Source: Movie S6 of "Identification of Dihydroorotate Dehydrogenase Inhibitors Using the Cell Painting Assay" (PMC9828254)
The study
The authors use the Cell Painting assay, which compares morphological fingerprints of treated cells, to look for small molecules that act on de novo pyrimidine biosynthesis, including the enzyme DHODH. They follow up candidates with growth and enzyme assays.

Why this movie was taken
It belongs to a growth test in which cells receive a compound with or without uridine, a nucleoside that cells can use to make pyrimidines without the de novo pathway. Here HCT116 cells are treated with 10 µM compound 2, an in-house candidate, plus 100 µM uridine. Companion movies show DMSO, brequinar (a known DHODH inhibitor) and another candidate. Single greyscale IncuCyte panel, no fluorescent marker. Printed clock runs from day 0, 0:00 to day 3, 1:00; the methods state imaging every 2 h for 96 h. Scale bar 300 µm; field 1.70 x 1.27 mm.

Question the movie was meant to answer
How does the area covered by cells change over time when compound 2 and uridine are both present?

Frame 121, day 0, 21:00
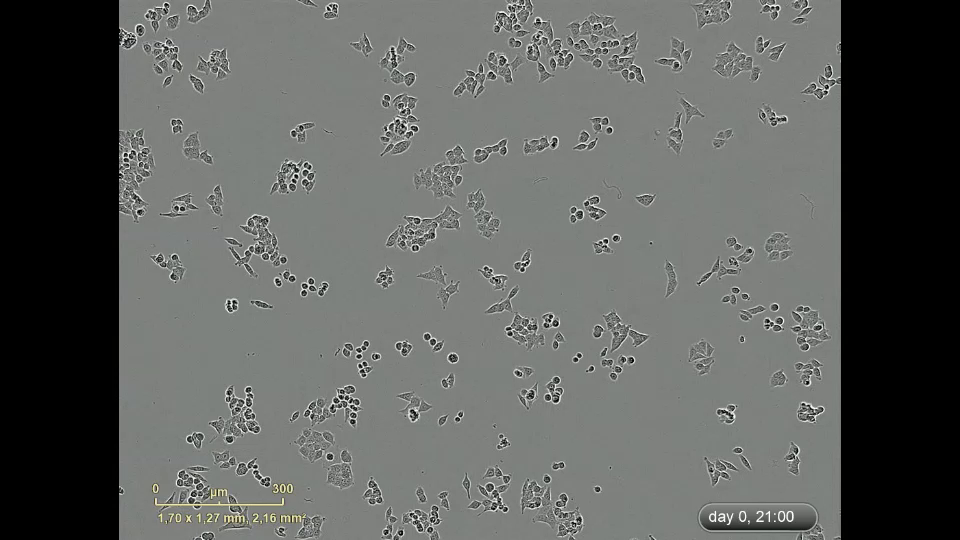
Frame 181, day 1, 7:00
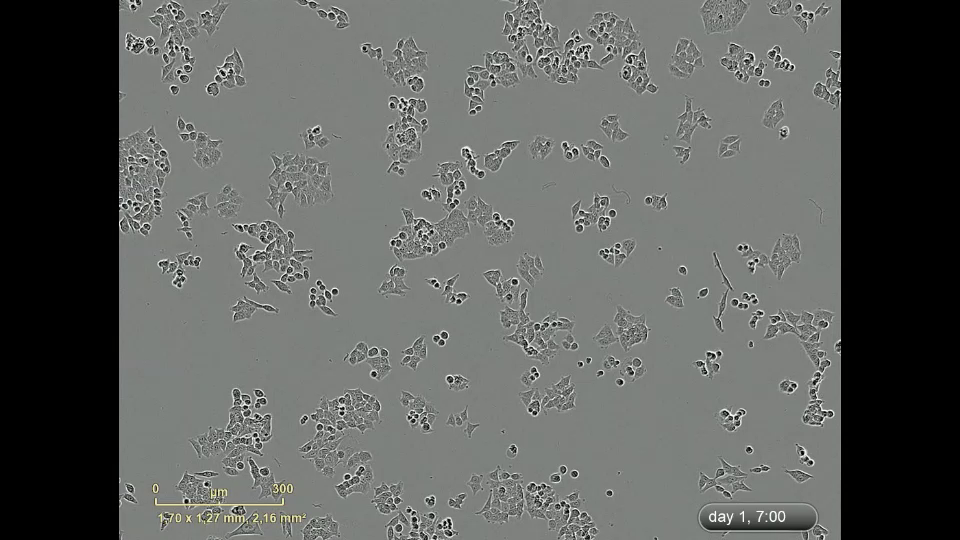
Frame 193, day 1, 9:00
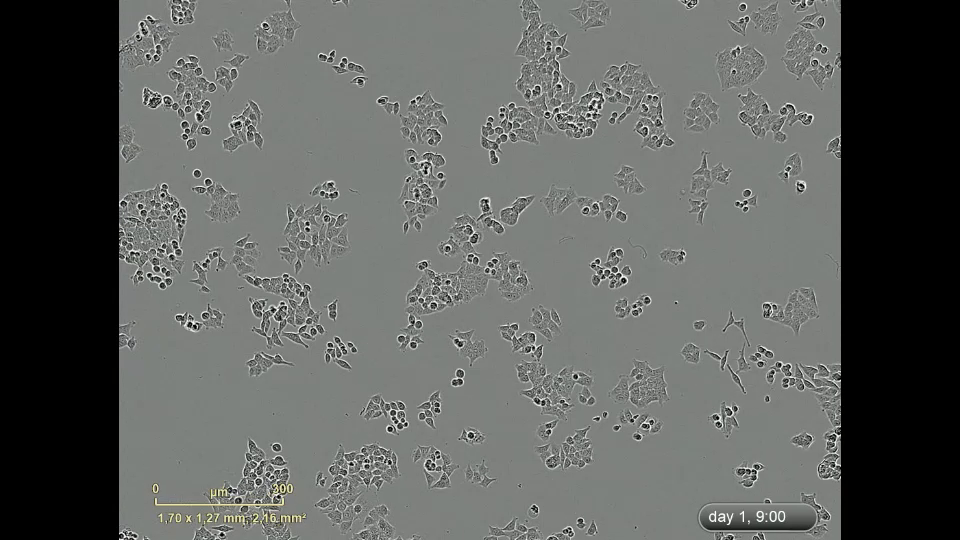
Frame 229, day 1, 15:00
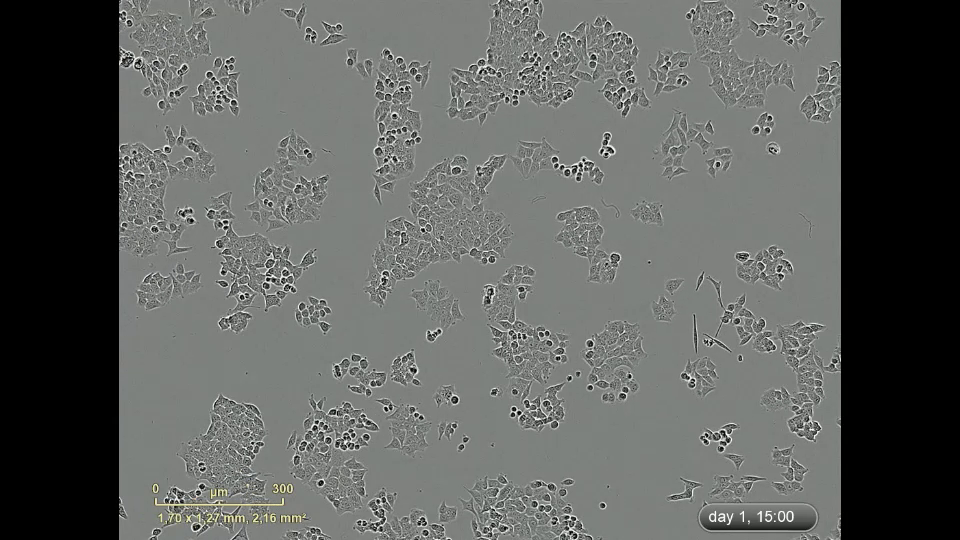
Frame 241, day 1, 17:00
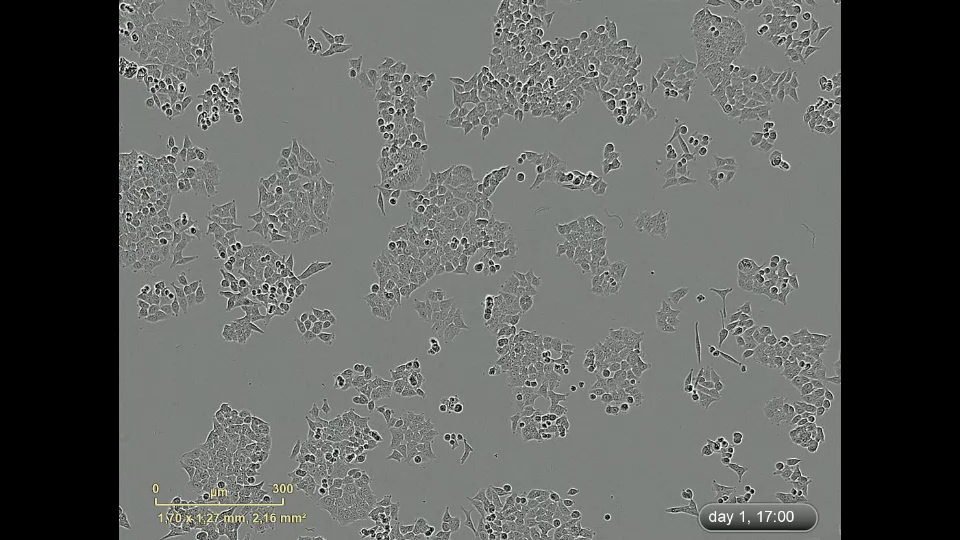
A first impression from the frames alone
One cell family rounds up together about every 13 to 15 hours for several rounds. This group is a tight cluster of round cells near day 0, 19:00 and day 1, 9:00. It rounds again near day 1, 22:00 and day 2, 12:00 to 13:00, and is flat or mostly flat in between, while nearby islands are at other phases. Related HCT116 cells are known to have correlated division times. It is less expected that the phase stays tight over about four rounds as the island grows from a handful to dozens of cells. Inherited cycle timing is the simplest reading. Coordination through junctions or collective contraction is also possible. The interval is shorter than the 17 to 20 hour doubling of covered area, so this family may cycle faster than average, or not every rounding may be a division.

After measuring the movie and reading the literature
A cancer-cell island divides in step for days
In a growing dish of colon cancer cells, one small island rounds up almost as one about every 14 hours for four rounds while one merging neighbour keeps its own beat, and 102 of 180 small areas in four growing films show a similar rhythm, which fits shared ancestry but was not tested by tracking families.

Two limits come first: lineages could not be tracked in these unlabelled hourly images, and the antiphase test rests on one pair of islands.

The island's beat is real. The movie holds about 73 roughly hourly images, each repeated six times. With stage jumps corrected against a fixed scratch, the group rounds almost completely at about 19, 32, 47 and 61 h and flattens between. Fitted intervals are 13.5, 14.4 and 13.9 h; the first bout is shallow. The whole-field index stays nearly flat, so the beat belongs to the island, not to focus or medium.

Rounding is probably mitosis. Round cells form doublets, the island grows from about ten cells to several tens by eye, and the rhythm is absent in two of two films in which growth stops.

The island is not exceptional. In 60-pixel tiles the rounding index repeats at 14-15 h in all four growing films opened; 102 of 180 tiles pass an AR(1) threshold, against 2 of 76 in the arrested films. The other 78 growing tiles do not pass. About 14 h is therefore an ordinary cycle here, and the slower doubling of area needs no fast family.

The cause is less certain. One neighbouring group peaks at 38, 52 and 67 h and stays about half a cycle out of step after merging (r = -0.44). This argues against contact pulling cells into phase, for one pair and about one cycle. Inherited timing fits, because HCT116 sisters and cousins have correlated interdivision times (PMC6299096), and stromal colonies divide in synchrony in early generations (PMC13473582). Three results count against a simple story. Neighbouring tiles correlate no more in growing than in arrested films, so that measure says nothing about kinship. In s002 neighbour correlation rises as the field fills, as coupling would predict. And the island's upper half does not broaden (SD 2.3, 2.3, 1.2 h), although its lower half (1.7, 3.1, 2.5 h) and the neighbour (2.0, 1.9, 3.2 h) give no such pattern and the errors are large. I put kin timing at about 70 % and coupling at about 20 %.

The source paper, in the passages, captions and figures read, reports confluence and rescue only. By eye the film matches the Figure S7 row for compound 7 plus uridine, so the inferred compound 2 label is probably wrong. What is left is a clear HCT116 example of known colony synchrony.

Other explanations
1. Contact-based or paracrine phase locking. For: island bouts do not broaden; neighbour-tile correlation rises in s002 from 0.02 to 0.16 as the field fills. Against: one touching neighbour stays in antiphase (n = 1 pair, about one cycle after merging); little rise in main (0.16 to 0.19), s005 (0.16 to 0.17) and s009 (0.20 to 0.23). About 20 %.
2. Collective contraction without division. Against: doublets, rising cell number by eye, no rhythm in the 2 arrested films. About 4 %.
3. Stage, focus, medium or video artefact. Against: neighbours in the same image in antiphase, flat whole-field index, mean between-tile r 0.03 in main. For a small shared part: s009 between-tile r is 0.09. About 1 %.
4. Compound effect. Against: same period in 4 of 4 growing films opened; their exact labels are uncertain. About 2 %.
5. Circadian gating. Against: 14 h period and islands at different phases in one dish; unsynchronised internal clocks not excluded. About 3 %.
Detrending artefact is unlikely: same processing gives no peak in 2 of 2 arrested films and a negative mean in the AR(1) null.
The reader's worry about 14 h against 17-20 h area doubling is ordinary: area is a poor proxy for cell number, and 14-15 h is the typical lag in all 4 growing films.

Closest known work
PMC13473582 (bone marrow stromal colonies, Sci Rep 2026), opened at passages: nearest phenomenon; 32 single-cell colonies, seven generations, division synchrony in early generations beyond a non-interacting branching model. Differs: primary stromal cells in separate colonies; merging islands not seen in the passages read.
PMC6299096 (Chakrabarti 2018), opened at passages: nearest in cell line, HCT116; interdivision correlation sister 0.73, cousin 0.34, mother-daughter -0.03; similar sister fates under cisplatin not due to proximity. Differs: pairwise correlations, not island-wide rounds.
PMC7018508 (eLife 2020), opened at passages: neuroblastoma and mouse ES lineages, cycle-length correlations to second cousins, no spatial trend.
PMC9822260 and PMC12271079: seen in search only, not opened.
Left as new: an HCT116 island in step for four rounds, and one merged neighbour keeping the opposite phase.

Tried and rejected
Ring-template detector missed most round cells and crashed on an image without detections. Dark-spot detector had partial recall of small daughters; not used for conclusions. Rounding index adopted because it rises when round cells are visible and falls when flat. A check gave no output and was rerun in pieces. A permutation null was replaced by an AR(1) null with the same detrending. Scratch tracking fails after about 53 h; phase correlation used alone there. Near-tile correlation was dropped as kinship evidence because arrested films show it more strongly. Width evidence is mixed: upper half SD 2.3, 2.3, 1.2 h, but lower half 1.7, 3.1, 2.5 h and the neighbour 2.0, 1.9, 3.2 h, with errors up to 1.3 h. Searches on spatial mitotic synchrony gave nothing closer.

